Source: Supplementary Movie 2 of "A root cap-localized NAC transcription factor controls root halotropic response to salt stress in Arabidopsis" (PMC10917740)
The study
The authors place Arabidopsis thaliana seedlings on split-agar plates with salt on one side, follow the direction of root growth, and test what the root cap, the root cap transcription factor SMB and the hormone auxin do in it.

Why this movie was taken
It is the wild-type (Col-0) recording; a companion movie shows the smb-3 mutant. One root carries DR5rev:3xVENUS-N7, a fluorescent auxin response reporter (shown in grey; brighter means stronger auxin response). Three-day-old seedlings were moved to medium with 250 mM NaCl at the lower right and imaged on a vertical plate with a tilted stereo microscope. The white arrow gives the direction of salt diffusion; pink arrows, when present, point to the two sides of the lateral root cap. Images are stated as every 2 min for 24 h; the clock runs from 00:00 to 22:56 h over 431 frames, about 3.2 min per frame on average. Scale bar 0.5 mm.

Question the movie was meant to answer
Does the auxin reporter signal on each side of the root tip change during exposure to the salt gradient, does the direction of root growth change, and when?

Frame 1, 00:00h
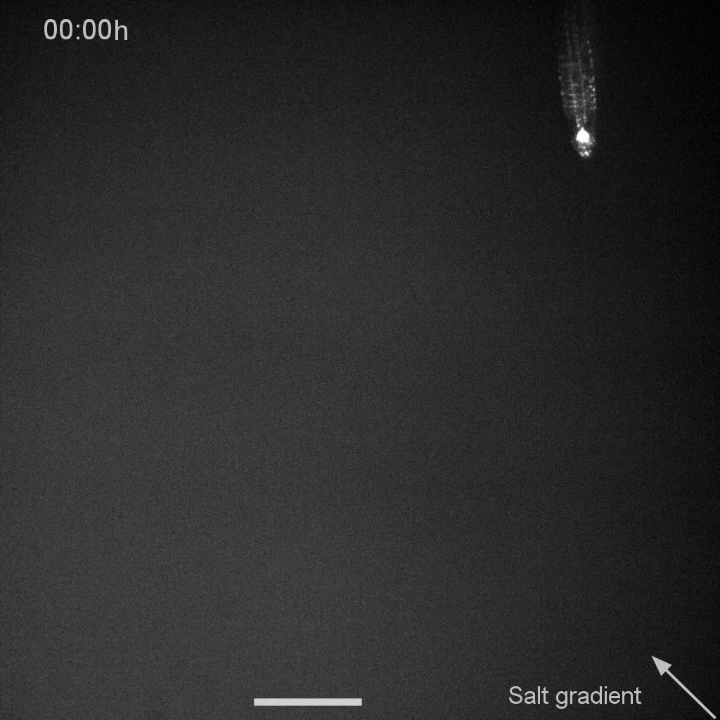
An Arabidopsis root tip steers by distributing auxin. From other work, auxin flows down the vascular cylinder to the stem cell niche and columella, where it accumulates, then PIN2 and AUX1 carry it back shootward through the lateral root cap and epidermis. Excess auxin on one flank slows cell elongation there, so the root bends toward that side; gravity, sensed by starch-filled amyloplasts in the columella, normally keeps growth downward. The experiment adds a competing cue: salt diffusing from below on one side. In earlier halotropism work PIN2 falls on the salt-exposed side and auxin is rerouted to the other, with DR5 about 20% down and 20% up (PMC5047658). The reporter follows transcriptional response in nuclei, so it lags auxin movement because VENUS must be made and mature, and fades slowly.

At the start, the root grows nearly as a gravitropic root would, its axis within about 5° of vertical and without a bend. DR5 response peaks in a compact spot at the tip, probably the quiescent centre and columella, with weaker nuclei in the cap below. Two fainter central files and both flanks carry signal shootward. The flanks are not equal: nuclei on the salt-facing flank are brighter, about 1.5-fold in summed signal, so any avoidance response must first overturn a bias of the opposite sign. How much salt has reached the tip cannot be seen.

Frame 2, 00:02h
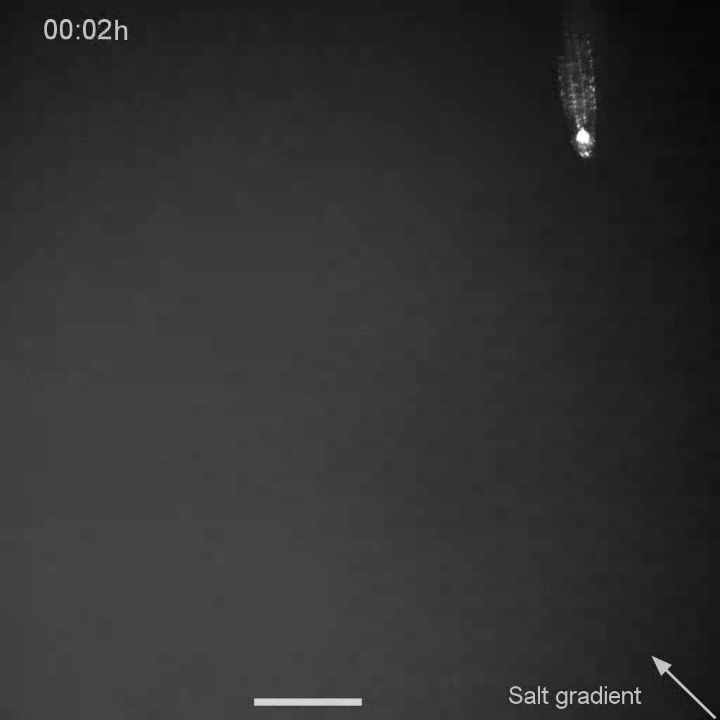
The root did not visibly change over these two minutes: its axis is still close to vertical, the DR5 maximum stays in the same compact spot at the tip, and neither flank has gained signal over the other. That is expected. Seedling roots of this age typically elongate by one to a few hundred micrometres per hour, so only a few micrometres of growth would be due, too little to resolve here.

Auxin itself can redistribute within minutes in other root responses, but the reporter must be transcribed, translated and matured, so an early shift in transport could already be under way unseen. The nuclear files shootward of the tip look fainter, but stable nuclear VENUS would not disappear this fast, and the surrounding agar changed brightness and texture too, so this is probably imaging rather than falling auxin response. This frame therefore serves as a second baseline.

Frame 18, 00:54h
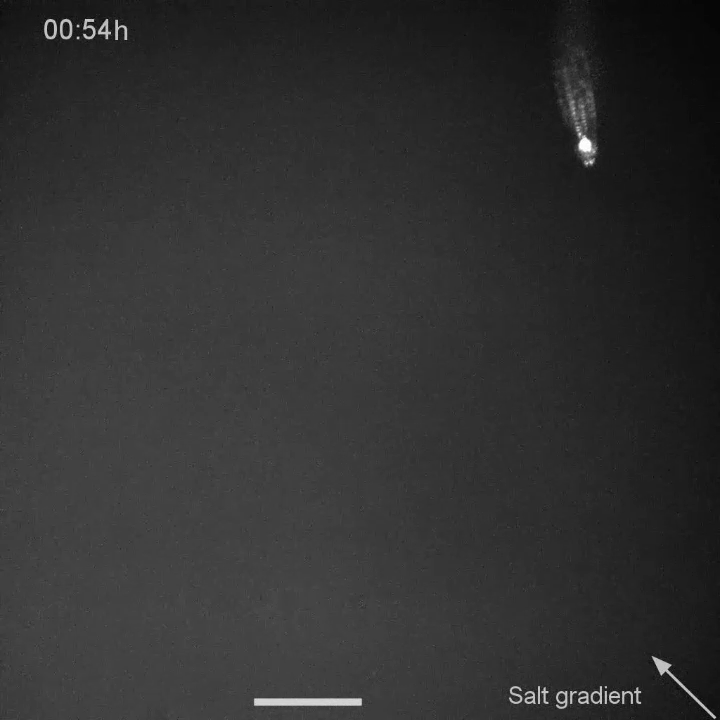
The root is still elongating roughly downward, and no salt-avoidance turn has begun. The DR5 maximum and the cap have advanced together by about 40 µm in 52 minutes, close to 50 µm per hour at a fairly steady pace. This is slow for a seedling root; transfer to new medium or early osmotic stress could explain it, but there is no pre-salt growth rate for comparison. The tip has begun to lean toward the salt side: its axis has tilted from about 5° to about 10° off vertical, and its short path slants that way too. That is opposite to avoidance and small enough to be ordinary wandering or a little drift.

The auxin maximum stays compact at the tip, so auxin supply and response there appear to be maintained. Neither flank of the lateral root cap has gained on the other, and the salt-facing flank keeps its roughly 1.6-fold stronger DR5 signal. A lean toward the richer flank is what auxin restraint of elongation would produce, though one root cannot show that it is the cause. The shootward files look softer on both sides, more likely from a focus change than from lost response. Either the salt cue is still weak at the tip or auxin redistribution has not yet reached the reporter.

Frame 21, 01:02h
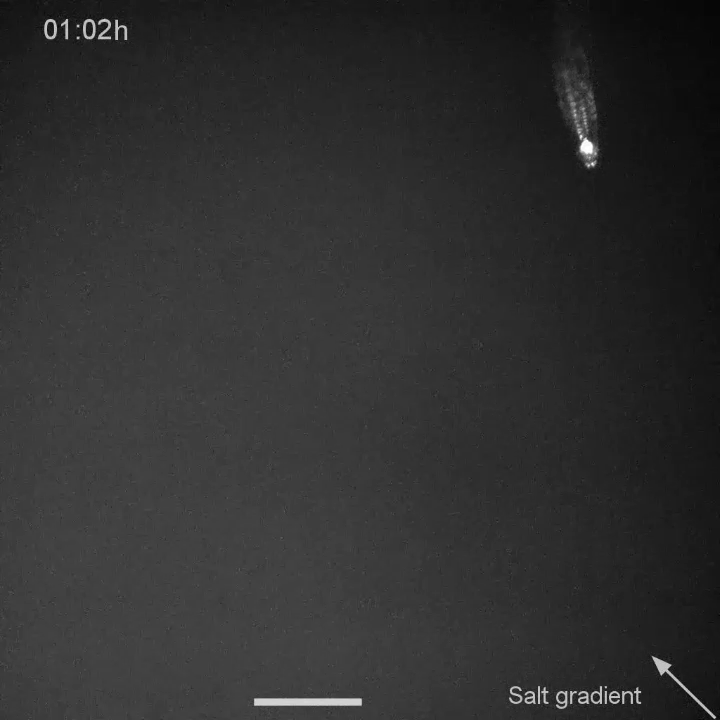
The root is still growing downward and shows no salt-avoidance turn. The DR5 maximum and the cap nuclei below it have moved forward together by roughly 10 to 15 µm in 8 minutes. That is too small a step to show whether growth has sped up from the earlier 50 µm per hour or so, but it shows that cells behind the tip are still elongating. The slight lean toward the salt side persists, without a new bend.

The auxin maximum remains compact, and neither flank of the lateral root cap has gained DR5 signal beyond the variation between frames. The nuclear files shootward of the tip are distinct again, which supports a focus change rather than lost auxin response as the reason they looked softer before. If salt is already altering auxin transport, the change is either too small or too recent for VENUS to report. The simpler guess is that little salt has yet reached the tip.

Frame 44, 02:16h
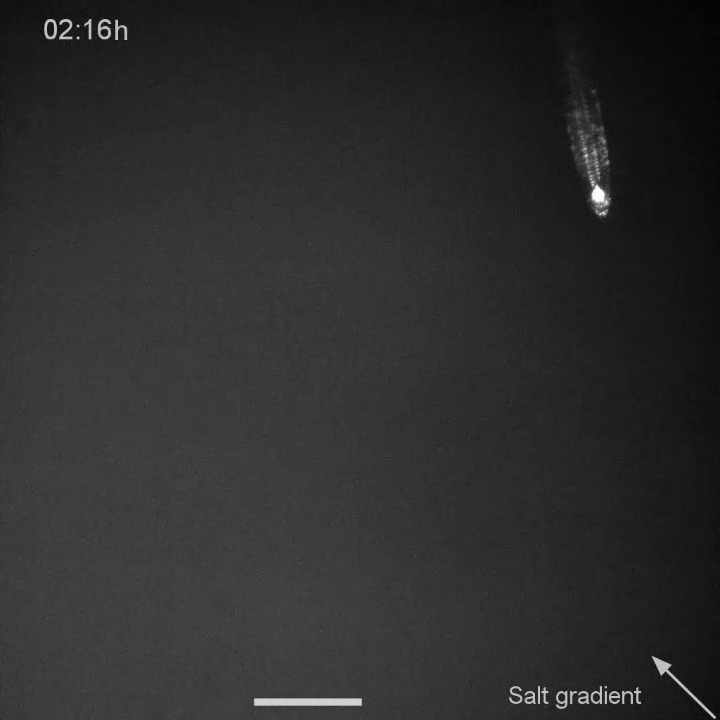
The root has sped up and still grows downward with a slight lean toward the salt, so avoidance has not begun. The DR5 maximum and cap advanced together by about 225 µm in 74 minutes, roughly 180 µm per hour, against about 50 in the first hour. The increase came early in the interval, and growth has been fairly steady since. Cells in the elongation zone are therefore expanding faster, probably as they recover from transfer. Salt strong enough to limit water uptake or block elongation would be expected to slow growth, so exposure at the tip is probably still mild.

The root axis keeps its lean of roughly 10° without curving further, so elongation on the two flanks is close to balanced. Auxin response is not: the salt-facing flank of the lateral root cap still carries about 1.6 times the DR5 signal of the other flank. Its nuclei have also become a little more distinct, which focus could explain. The bias dates from the start of the recording, so it is not evidence of a salt response; on the avoidance model, the opposite flank should now gain DR5 signal.

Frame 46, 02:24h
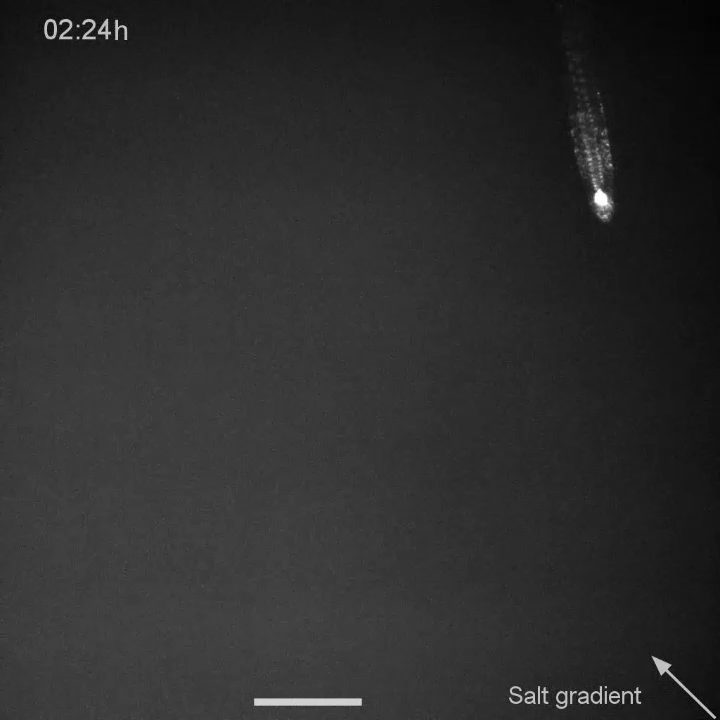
The root keeps growing downward with its slight lean toward the salt, and no avoidance bend has formed. The DR5 maximum and cap advanced about 20 to 25 µm in 8 minutes, consistent with the roughly 180 µm per hour seen before. Cells in the elongation zone therefore appear able to keep expanding, with no sign yet that salt limits water uptake. Part of the small sideways step is shared by nuclei well behind the tip, so the organ probably shifted slightly on the agar; it is not evidence of unequal elongation.

Auxin response stays strongest in the compact maximum. The salt-facing flank remains clearly the brighter of the two, about 1.6-fold, while nuclei on the opposite flank persist at a lower level. Shootward nuclei sharpened while the lowest cap nuclei blurred, which fits a focus change better than auxin moving out of the cap. The DR5 rise on the flank facing away from salt that the avoidance model predicts has not appeared.

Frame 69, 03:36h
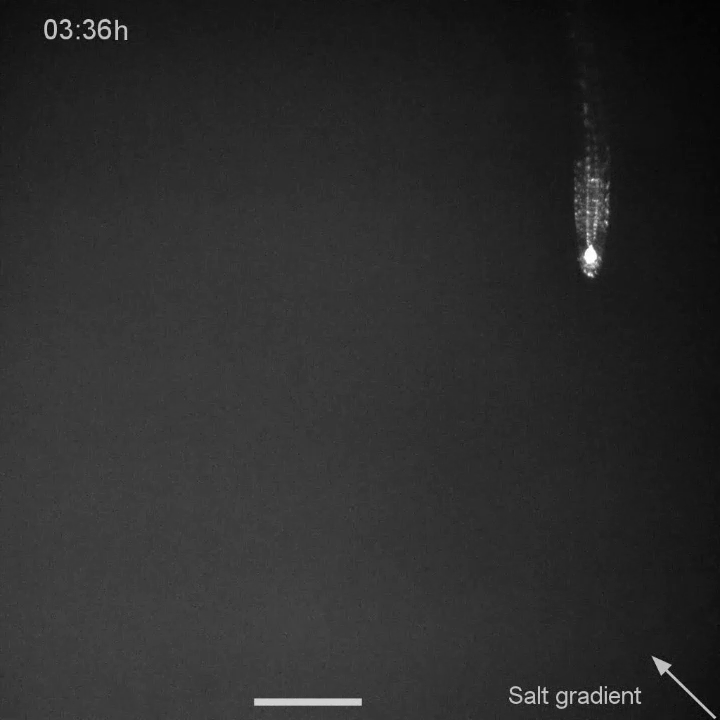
The root tip has swung out of its lean, its first directional change in this movie. The path lost its slant toward the salt at about 02:30, was drifting away by 02:50, and since about 03:15 has held roughly 16° to the far side. The tip axis follows more slowly and now points close to vertical, while the older root behind keeps its lean, leaving a shallow bend. Cells on the salt-facing flank must therefore be elongating slightly more than those opposite. This could be the start of salt avoidance, but gravitropic correction or ordinary nutation would turn the tip the same way.

Auxin response shifts along with the bend. Signal on the flank away from salt has risen by a third to a half since about 02:30, while the salt-facing flank has hardly changed, so a bias that was about 1.6 to 1 toward the salt side has shrunk to near 1.2 to 1. Part of that could be sharper focus, and a gravitropic correction would also enrich the far flank, which is the lower one while the root leans toward the salt.

The DR5 maximum advanced about 270 µm in 72 minutes, near 225 µm per hour and fairly steady, so salt is not yet limiting overall elongation. A row of nuclei about 350 µm behind the maximum kept its distance, placing most elongation farther shootward.

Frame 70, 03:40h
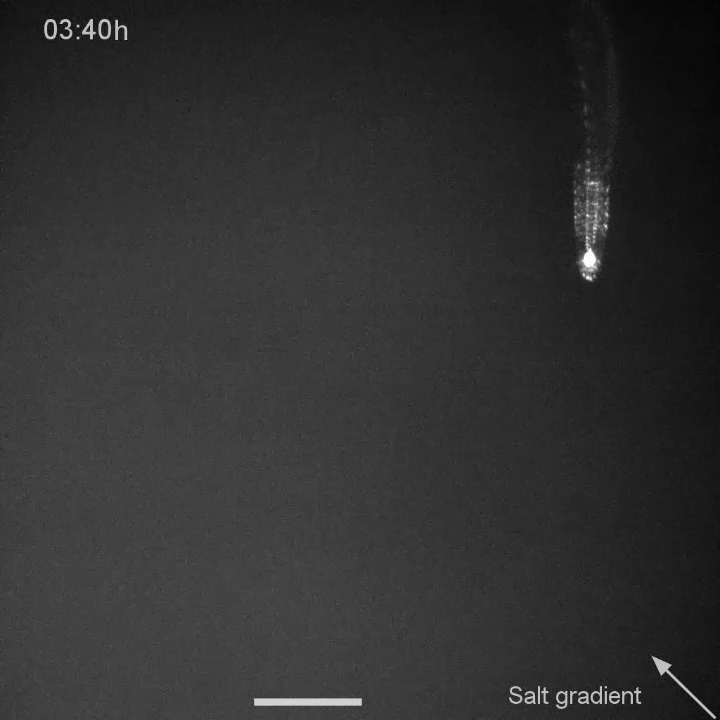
The root keeps growing a little to the far side of vertical, and four minutes are too short to tell whether the shallow bend away from salt is developing into avoidance. The DR5 maximum and the nuclear row about 350 µm behind it advanced together by roughly 12 to 18 µm, consistent with the earlier rate near 225 µm per hour. Central nuclei about 700 µm behind the maximum seem to have moved less, supporting the view that most elongation lies shootward of that row, though the difference is close to measurement error. The tip's sideways step away from salt is only about 4 µm.

Nuclear DR5 signal is close to balanced across the lateral root cap, the salt-facing flank keeping only a slight lead. A faint, diffuse line has appeared beside the older root on its salt-facing side, while nearby central nuclei have softened. It lacks resolved nuclei, so it is probably a focus or surface-film effect, not new auxin response in the salt-facing epidermis.

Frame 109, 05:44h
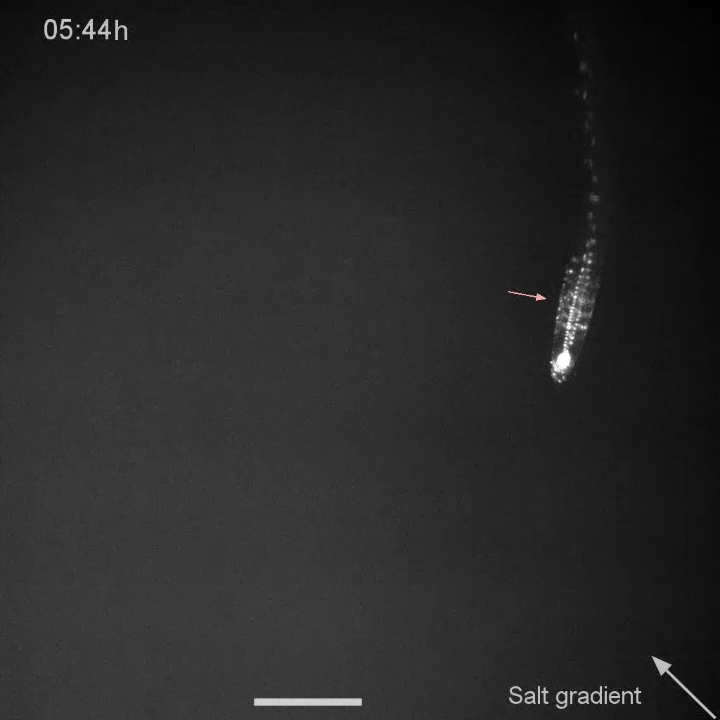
The root is now growing away from the salt at a definite angle. Its path has held a steady 12 to 18° to the far side, and the tip axis has come round to match, passing vertical to point about 13° that way with the older root curving behind it. This weakens the gravitropic-correction reading of the earlier bend, since gravity alone should not carry the tip past vertical, though nutation remains possible. Cells on the salt-facing flank must have elongated more than those opposite. The DR5 maximum advanced about 490 µm in 124 minutes, near 240 µm per hour and steady, so the root is steering without slowing.

Auxin response has changed sides. The shift that began with the bend reached parity at about 04:00 and passed to the far flank at about 04:15. Lateral root cap nuclei there form a distinct row, marked by the pink arrow from about 04:40, while the once-bright nuclei opposite have become dim or blurred, most clearly by 05:26. The lead in summed signal is still modest and unsteady, roughly 1.0 to 1.3-fold. That is the asymmetry expected to restrain elongation on the far flank, and since this flank is the upper one once the tip passes vertical, gravity should favour the other. Slight root rolling or focus could exaggerate the difference, because the central file now lies nearer the salt-facing edge at the shootward end of the cap.

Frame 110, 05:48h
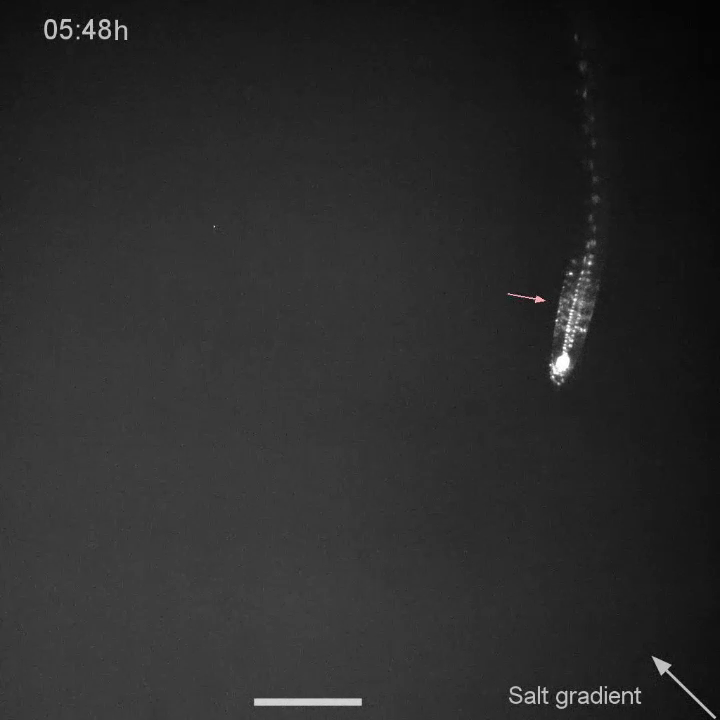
The root continues its turn away from the salt without a detectable change in angle or speed, as expected over four minutes. The DR5 maximum advanced roughly 15 µm, in line with about 240 µm per hour, and stepped slightly farther from the salt. The cap nuclei and the flank nuclei moved forward with it. Central nuclei about 550 µm behind the maximum also advanced, while those about 750 µm behind barely moved. This suggests that much of the pushing comes from cells expanding between them, though the difference is close to measurement error.

The auxin response asymmetry also persists: nuclei in the lateral root cap on the side away from salt still form a discrete row, while the opposite flank shows mostly diffuse signal. Seeing this in two frames makes single-frame flicker unlikely, but it cannot exclude root rolling or a focus difference. With a slowly fading nuclear reporter, persistence does not show that auxin is still being redirected.

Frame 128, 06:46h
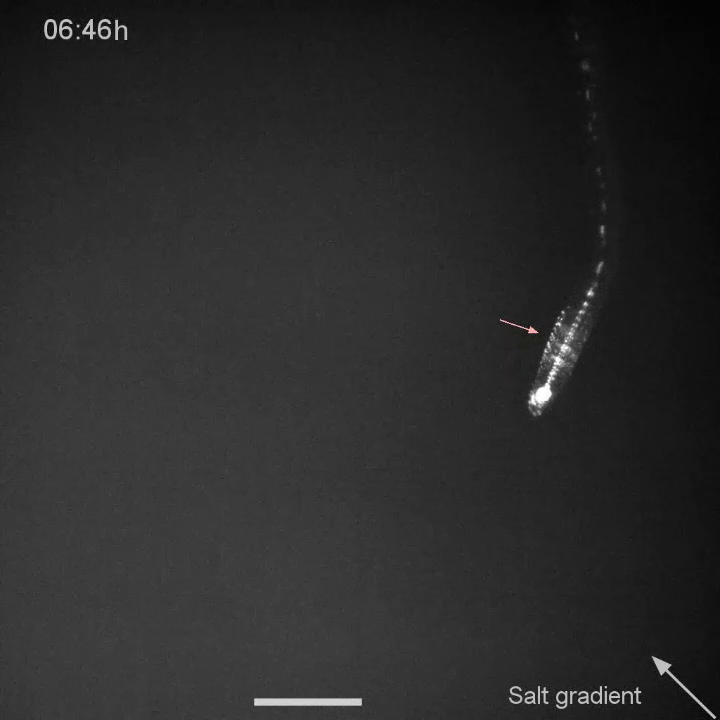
The root is now committed to turning away from the salt: its tip axis has swung from about 13° to about 25° past vertical, mostly by steady bending. Gravitropic correction cannot explain this, and nutation is now a poor fit. Curvature is concentrated roughly 600 to 700 µm behind the DR5 maximum, where central nuclei have spread farther apart, so cells there are probably elongating faster on the salt-facing side. That part of the root has also bulged slightly toward the salt.

The maximum advanced about 170 µm in 58 minutes, slower than the previous 240 µm per hour. Auxin restraint on the far flank or early salt stress could cause that, as could growth out of the image plane.

The asymmetry in auxin response has grown, from roughly 1.2-fold to 1.7-fold in favour of the far flank: lateral root cap nuclei away from the salt form a tighter, continuous row, while the opposite flank is mostly diffuse. This fits auxin restraining elongation on the inner side of the bend. The two central files seen until now have also come to look like one, as they would if the root rolled and brought one in front of the other, so rolling may still exaggerate the flank difference.

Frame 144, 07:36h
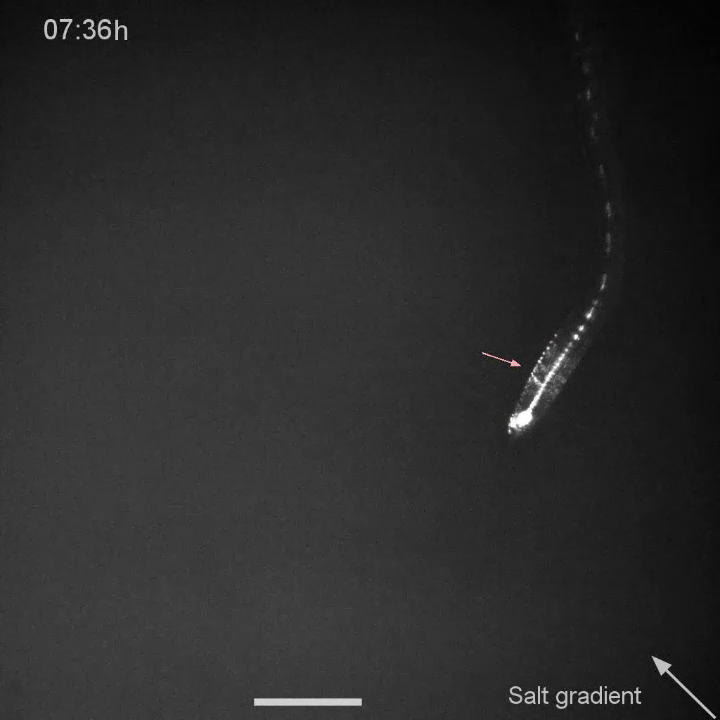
The root continues turning away from the salt, its tip axis swinging from about 25° to 33° past vertical, and the movement is gradual, not a sudden jerk. The DR5 maximum advanced about 145 µm in 50 minutes, near 175 µm per hour, so the recent slowing has persisted without becoming an arrest. Central nuclei roughly 600 to 1,000 µm behind the maximum have separated, and that stretch bows further toward the salt. Cells there are still elongating, presumably more on the outer, salt-facing side.

The auxin response remains stronger on the inner flank, where lateral root cap nuclei form a clean file with an oblique row joining the centre, while the salt-facing flank stays diffuse. The brightest distal cap nuclei now sit on the side away from salt as well, so the asymmetry may extend to the cap apex. The central file has sharpened and looks continuous, suggesting a deeper focal plane or slight rolling, so I would not conclude that auxin response has risen further.

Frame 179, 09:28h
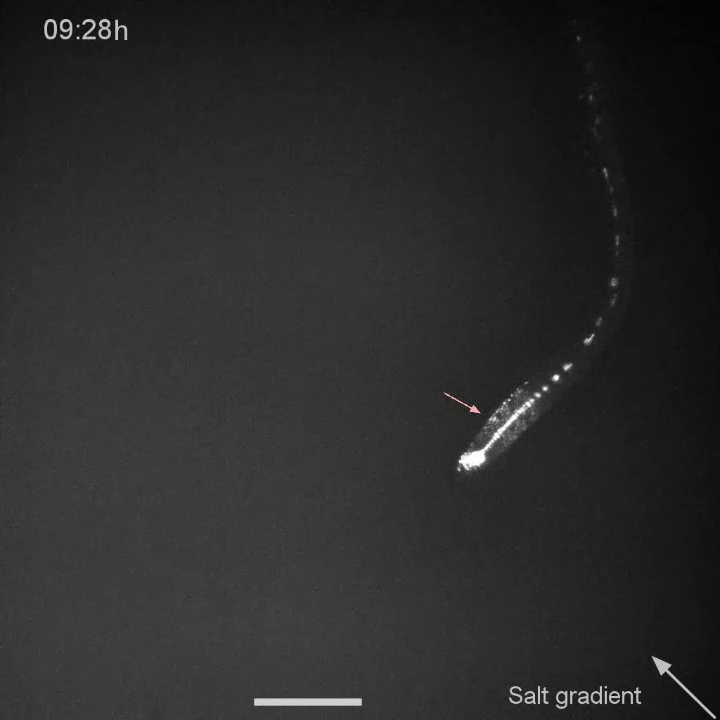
The root is still turning away from the salt, but more slowly: its tip axis has swung from about 33° to 45° past vertical, roughly 6° per hour against nearly 10° before. It now grows roughly across the direction of salt diffusion, perhaps as a compromise between avoiding salt and responding to gravity, though a weakening bending signal would also fit. The DR5 maximum advanced about 300 µm in 112 minutes, a steady 160 µm per hour. Central nuclei shootward of the cap spread farther apart, so elongation continues despite salt exposure. The older bend has shifted about 40 µm toward the salt, probably from reaction to the advancing tip or residual unequal elongation.

The auxin response asymmetry persists but is less clean. Lateral root cap nuclei on the inner flank remain discrete, but their file is patchier and the oblique row has lost definition, while the salt-facing flank remains diffuse. This could reflect fading auxin response or slight rolling or focus change.

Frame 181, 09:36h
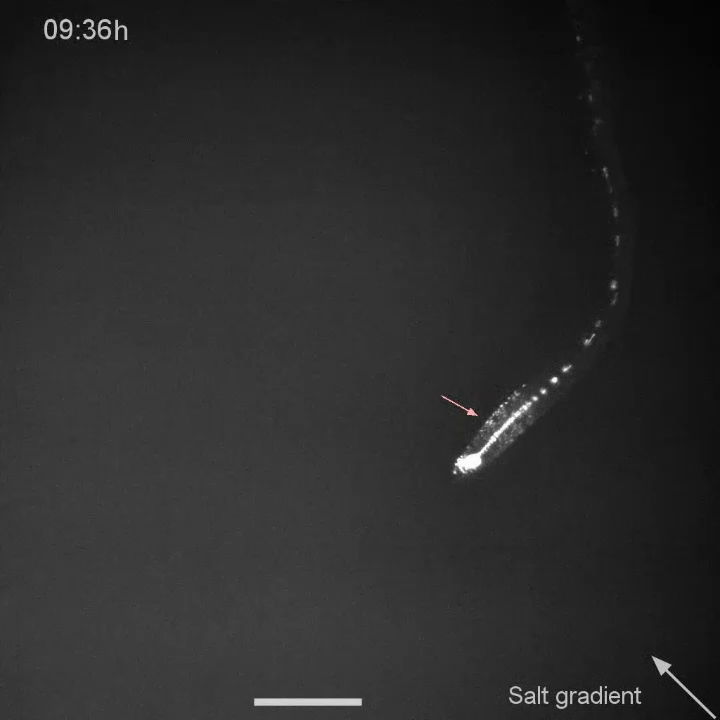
The root keeps pushing its tip across the salt gradient at about 45° past vertical, with no resolvable further turning in eight minutes; the recent rate would give less than 1°. The DR5 maximum advanced roughly 20 to 25 µm, in line with about 160 µm per hour. Central nuclei around 500 µm behind it moved a little over half as far, and those near 750 µm barely moved. Most elongation therefore appears to lie ahead of the main bend, although these steps are close to measurement error. The bend itself is probably mostly older tissue that has nearly finished expanding.

Auxin response remains lopsided: lateral root cap nuclei on the inner flank are still discrete, while the salt-facing flank is mostly diffuse, and neither side changed beyond frame-to-frame variation. The patchier file seen earlier has not faded further, so a falling auxin response is not supported. At this heading the salt-facing flank points almost directly at the source, so a salt difference across the root, if sensed, could still sustain the asymmetry.

